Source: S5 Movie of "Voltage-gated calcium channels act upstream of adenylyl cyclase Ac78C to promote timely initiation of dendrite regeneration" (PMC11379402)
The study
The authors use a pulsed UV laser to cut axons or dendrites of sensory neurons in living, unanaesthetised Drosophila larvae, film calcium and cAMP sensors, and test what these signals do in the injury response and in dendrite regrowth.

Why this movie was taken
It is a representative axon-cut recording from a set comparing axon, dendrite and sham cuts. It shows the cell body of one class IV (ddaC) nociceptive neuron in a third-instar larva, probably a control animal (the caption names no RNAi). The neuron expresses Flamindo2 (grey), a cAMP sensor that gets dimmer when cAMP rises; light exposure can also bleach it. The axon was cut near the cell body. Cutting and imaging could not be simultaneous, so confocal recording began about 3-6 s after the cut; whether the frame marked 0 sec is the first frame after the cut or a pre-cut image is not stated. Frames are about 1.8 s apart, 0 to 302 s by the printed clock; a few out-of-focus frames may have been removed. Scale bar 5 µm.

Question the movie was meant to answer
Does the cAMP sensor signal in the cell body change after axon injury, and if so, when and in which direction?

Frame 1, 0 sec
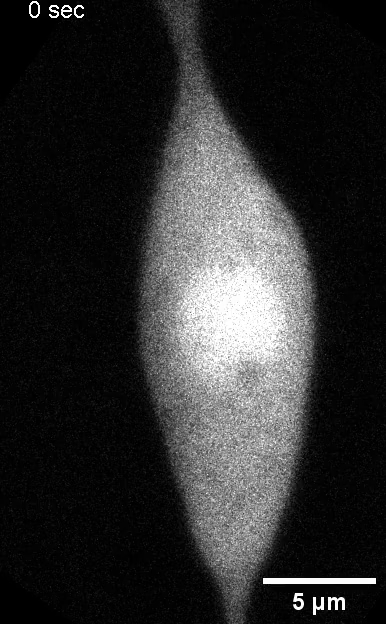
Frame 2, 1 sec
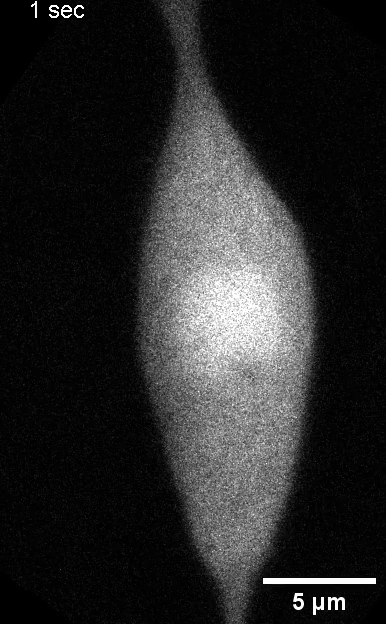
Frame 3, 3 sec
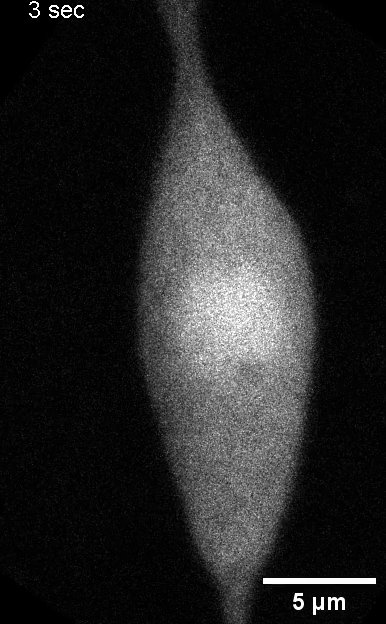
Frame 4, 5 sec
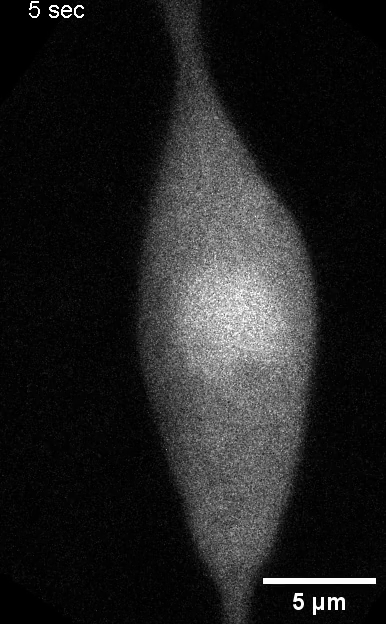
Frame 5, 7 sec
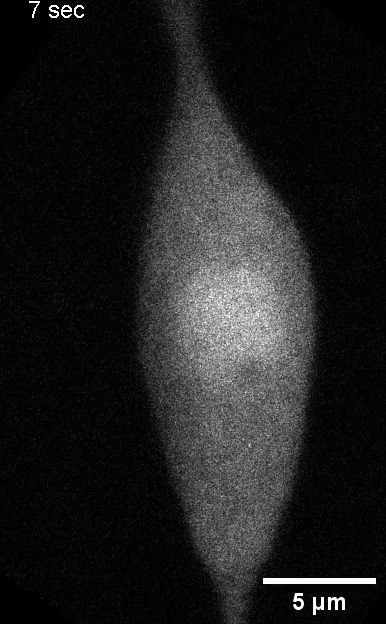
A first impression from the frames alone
Fast Flamindo2 loss that reverses under continued imaging, as expected for a transient cAMP rise in the soma. Seen: the soma loses about 60% of its signal in about 20 s, reaches about a third of the start value near 75-95 s, then climbs to about 59% while imaging continues and with no swelling or blebbing. Established: Flamindo2 dims when cAMP rises, and irreversible bleaching cannot brighten it. Inference: reversible photodimming under constant illumination should settle at a steady level and not recover later, so the reversal also weakens that explanation, provided laser power was constant. Early cyclase activation followed by phosphodiesterase clearance fits best. A pH transient or a light response of this photosensitive nociceptor that adapts remains possible.

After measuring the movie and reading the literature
Cut axon: cAMP sensor dims, then partly recovers
In this one fly sensory neuron filmed after its axon was cut, the cAMP sensor loses two thirds of its first-frame light within about 75 seconds and regains about 40% of that loss by five minutes, a course the source paper already reports and plots as a transient cAMP signal.

After the axon of this nociceptive neuron is cut, the cAMP sensor in its cell body dims and then partly recovers. In this one cell (1 of 1 axon-cut movie) the signal falls to 0.43 of the first frame by about 20 s, bottoms at 0.33 near 76 s, and returns to about 0.61 by 302 s, regaining some 40% of the fall. Cytoplasm, probable nucleus, both ends of the soma and the summed light all follow this course. Focus shifts cause small steps and a stall, but not the gradual gain, which is about ninety times frame noise. The first frame lies on the later decay, so it is probably already post-cut and the true loss is larger.

A dip and recovery also occurs in the control dendrite-cut movie (S4) and is absent in the dendrite-cut movie with Ac78C knocked down (S6). No sham or second axon-cut movie is supplied.

The source paper reports this very result. Its axon-cut mean (n=10) dips to about 0.35 of pre-cut and climbs to about 0.5, meeting the sham mean (n=5), which bleaches without recovery. The text cites this movie and argues from depth and recovery, as the first reader did. Not every cell agrees: about 2 of 10 axon-cut minima, read by eye, lie above all sham cells.

What is seen is a reversible loss of sensor light. That it is cAMP is inferred. I put a transient cAMP rise over bleaching at about 75%, chiefly because the same sensor's dendrite-cut dip requires a cyclase. After axon cuts that test came out against the simple extension: Ac78C and calcium-channel knockdown leave the response unchanged, and the authors say the axon-cut cyclase is unknown. Phosphodiesterase clearance was not tested.

The main rival is acidification following calcium entry. Flamindo2 is pH sensitive, axon cutting raises calcium, and soft sham cuts do not (n=10), so sham cannot exclude it. Known acid shifts in fly motor boutons are only about 0.1 unit and last seconds, which makes a pure pH account unlikely. A cAMP-insensitive sensor after axon cut would settle it.

The observation is correct and the reading reasonable, but both are already a main published result, so interest is low. What remains is a missing specificity control for axon cuts.

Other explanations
1. Transient acidification after calcium entry dimming a pH-sensitive citrine sensor: about 15% as main cause after axon cut, and possible as a contribution. For: its makers say Flamindo2 suffers from pH sensitivity; calcium rises after axon cut (S2, 1 cell, peak 12.6-fold; mean about 4.8-fold, n=14); soft sham gives no calcium rise (n=10), so sham cannot exclude this; the axon dip resists cyclase and VGCC knockdown, as axon-cut calcium resists VGCC knockdown. Against: bouton acidification in fly larvae is about 0.1 pH with recovery time constant about 11 s, small and brief for this fall; and the dendrite-cut dip needs Ac78C. I did not find calcium measured in Ac78C RNAi neurons, so that last point is not fully separated from calcium.
2. Bleaching, photoswitching or sensor replacement: about 4%. Explains much of the fall (sham also loses about half by 300 s) but not the recovery, absent in mean sham traces and S6.
3. Focus, display or laser-power artefact: about 3%. Focus shifts make small steps only; no laser-power log exists to check.
4. Adapting light response of the nociceptor: about 3%. Mean sham, with UV aimed within microns of the soma, shows no recovery.

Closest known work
Nearest: PMC11379402 (source, opened): same movie, same curve, same cAMP reading, with sham controls; it differs only in normalising to a pre-cut image. Nothing in the observation is left as new; what is left is an untested pH alternative for axon cuts.
PMC4069001 (opened): Flamindo2 falls to 25% with cAMP, remains pH sensitive; states that a mutant, Flamindo R279E, served as pH control in earlier work. No injury.
PMC4896747 (opened, passages): PKA upstream of Wnd/DLK in injured fly axons; no live cAMP trace in the passages read.
PMC4282566 (opened, passages): calcium-linked acidification and recovery in fly larval boutons; basis of the pH rival.
PMC3264548 (not opened, search entry): calcium waves within seconds of axotomy in fly larvae.
PMC8390926 (not opened, search entry): laser-evoked calcium in class IV neurons.

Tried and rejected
Focus loss, drift, saturation, duplicated frames and swelling as the main cause. Frame 1 as a pre-cut image (lies on the post-cut decay). S4's end value of 1.32 as an overshoot: the Fig 8A control dendrite cell (-50, -71, -46, -36% of pre-cut, i.e. 0.58, 1.08, 1.28 of its first post-cut frame) has nearly the same course, so it follows from a post-cut reference. The two-stage recovery (slow, stall, faster after frame 121) was not pursued: one cell, and the stall coincides with focus shifts. My searches found no earlier live cAMP trace after axotomy; they cover open abstracts only.

